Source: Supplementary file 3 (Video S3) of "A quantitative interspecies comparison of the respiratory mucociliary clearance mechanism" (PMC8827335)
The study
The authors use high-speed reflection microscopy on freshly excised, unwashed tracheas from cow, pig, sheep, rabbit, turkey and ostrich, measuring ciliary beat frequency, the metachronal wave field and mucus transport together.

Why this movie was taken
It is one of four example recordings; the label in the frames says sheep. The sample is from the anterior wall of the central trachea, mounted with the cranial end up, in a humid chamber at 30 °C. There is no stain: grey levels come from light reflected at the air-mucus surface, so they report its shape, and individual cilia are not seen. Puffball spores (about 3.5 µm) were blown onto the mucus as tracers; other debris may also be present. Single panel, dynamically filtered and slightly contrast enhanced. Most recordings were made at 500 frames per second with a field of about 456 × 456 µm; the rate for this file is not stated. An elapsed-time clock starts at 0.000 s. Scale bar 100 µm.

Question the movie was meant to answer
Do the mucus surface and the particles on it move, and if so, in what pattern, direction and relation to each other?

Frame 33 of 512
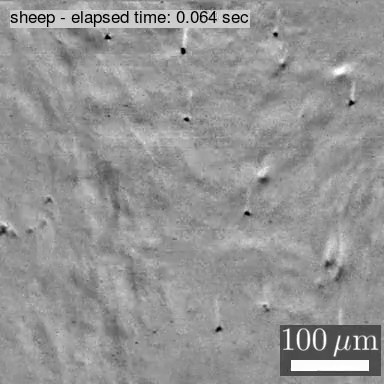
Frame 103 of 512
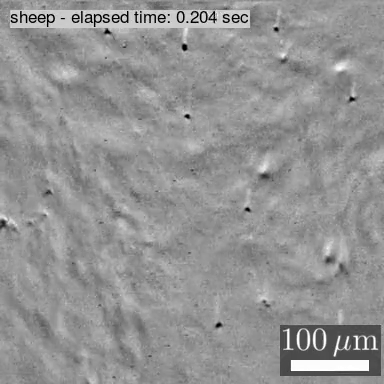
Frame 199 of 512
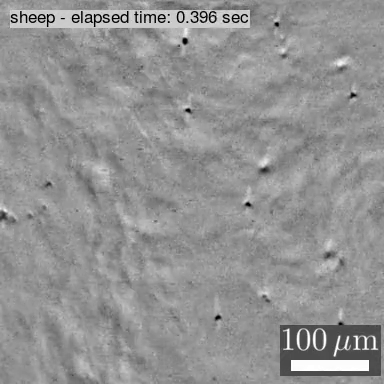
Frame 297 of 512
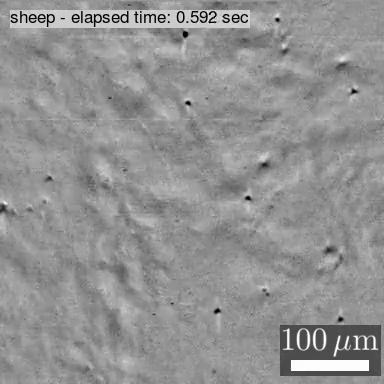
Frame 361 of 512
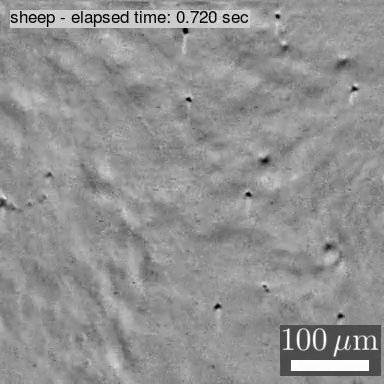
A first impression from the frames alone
A thin, straight, oblique strand seems embedded in the mucus, carried with it and lit up about once per beat. Seen: a narrow pale line, very roughly 40-70 µm long and parallel to the left-flank wave bands, appears in frames 30, 33, 132, 161, 190, 219, 336, 379, 409, 438, 467 and 496. It is weak or absent in many in-between samples about half a beat away (for example 146, 175, 205, 423, 452, 481). It keeps its tilt, and its position creeps cranially by an amount similar to the neighbouring tracers, unlike the wave crests, which recur at tissue-fixed places. Known: submucosal glands in large mammals can release mucus as strands. Inference: this may be a mucus strand or fibre that reflects only at one phase of the local surface tilt. If so, the mucus is not uniform here, and a stiff strand could influence local wave direction and shear. The notes do not mention it.

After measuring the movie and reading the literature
Pale line edges a drifting smooth mucus patch
In one film of sheep airway mucus, a faint pale line is real and drifts with the mucus, and averaging the film along the drift shows that it is most likely the bright edge of a smooth oval patch about 0.17 mm long rather than a lone fibre that flashes once per ciliary beat.

Airway mucus rides on beating cilia toward the throat. In this sheep film the first reader saw a pale oblique line that seemed to drift with the mucus and light up once per beat, and proposed a mucus strand. What follows rests on one line and one patch in the only sheep movie; the unfiltered recording, any height measurement and any mucin label are unavailable, so material and cause are untested.

The line is real. It makes one unbroken drifting track through 512 frames, with positive contrast in 99.8% of them. It moves cranially at about 44 µm/s. Its sideways speed, 0.041 px/frame, is close to that predicted from the two nearest spores, 0.037 and 0.040; farther spores are slower, 0.028 and 0.032, as the velocity gradient requires. A tissue-fixed line fits badly (correlation -0.27 versus 0.74), and the wave is far faster.

'Lit once per beat' is too strong. Contrast changes about two-fold with the 15.6 Hz beat and does not vanish at any phase; the frames called empty and lit overlap in contrast.

The main correction concerns what the line is. Averaging along the local drift removes the wave and leaves what the mucus carries. The line becomes the right rim of an oval about 165 by 68 µm. I traced the outline on half of the frames and scored it on the rest, in four splits, against 600 random placements. Normalised rim contrast was matched by none; the smoothness of the inside relative to the outside by at most one. The lower rim drifts like the line.

Some results go against a complete oval. The left and upper-left rim is faint, and 6-37 of 600 placements match the fraction of outline above threshold. The template was drawn after seeing the image. The film's time average has been removed, which may distort faint edges.

I conclude that the line is most likely the edge of a smooth patch in moving mucus (about 75%); a strand, perhaps bordering the patch, remains possible (about 17%). Local non-uniformity of this mucus is supported. A stiff strand steering waves is not: beat modulation inside the patch is ordinary.

Cow, pig and turkey films (0 of 3) show no such outline, but registration there was weaker. The source-paper passages and figures examined do not mention it. The nearest opened paper, PMC8620232, shows bundles, threads and assemblies in stained or bead-labelled pig mucus. What is left as new is one rimmed smooth patch in unlabelled sheep mucus: a new case of known inhomogeneity.

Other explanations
1. Isolated mucus strand or fibre (first reader), about 17%. For: narrow, long, persistent, carried with the mucus; it is by far the strongest part of the outline (7-11 grey levels against 0.5-2.8 on the opposite side). Against: a second rim moves alike and the whole outline beats 600 placements in held-out frames. Apparent width about 5 µm lies between stained pig gland bundles (about 25 µm) and threads (<2 µm), but optical width need not equal strand width. A strand bordering or looping round the patch is not excluded.
2. Tissue-fixed fold, <2%. Zero-velocity correlation -0.27, continuous drifting track.
3. Wave crest, <2%. My phase-gradient estimate is 2.1 px/frame, about 1350 µm/s, some 30 times the line; it exceeds the sheep speeds of some hundreds of µm/s in Fig. 8 and is probably an overestimate, but those too are several times the line's 44 µm/s. The line also persists through all phases.
4. Filter or compression artefact, about 5%. Spore tails are filter ghosts, but stay where the spore passed and switch sides; the line moves with the mucus. Wrong-sign registration gives no outline. Faint rim segments may still be distorted.
5. Bubble or fluid inclusion: one possible identity of the patch, within the 75%; untested beyond its elongate shape.

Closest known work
Nearest: PMC8620232 (opened): pig tracheal mucus contains gland bundles (about 25 µm), goblet-cell threads (<2 µm) and thicker assemblies moving on live explants. Same: structured mucus carried on an excised trachea. Differs: pig, stained or bead-labelled, fluid-bathed; the passages read describe no smooth oval patch. Left as new: one unlabelled, air-exposed sheep example of a rimmed smooth patch.
PMC5596833 (opened): gland bundles 20-30 µm wide, moving intermittently at 0.34 mm/min. The sheep line moves steadily over 1 s at about 2.6 mm/min, with its neighbours.
PMC13672628 (opened): same group and method; grey level reports slope. Its patches concern beat frequency and wave coordination, not carried mucus.
PMC7541087, PMC10661087, PMC9060506 (not opened): mucus strands in pigs or large animals.
PMC5434541 (not opened): X-ray imaging in excised pig and sheep trachea.

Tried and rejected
Tissue-fixed line and wave crest. Complete disappearance between beats. Moving filter ghost. A chance outline: held-out test against 600 placements. A stiff patch damping the wave: beat amplitude inside at the 49th percentile. A patch interior moving at another speed: none found, but weak test. Rotation by the flow: tilt steady within about 1°, too small to test. Low roughness as a sheep-only signature: not distinctive (0.43 of median in sheep, 0.44-0.58 in the others). Spore tracks p2 and p3 merged onto one particle and were not used.

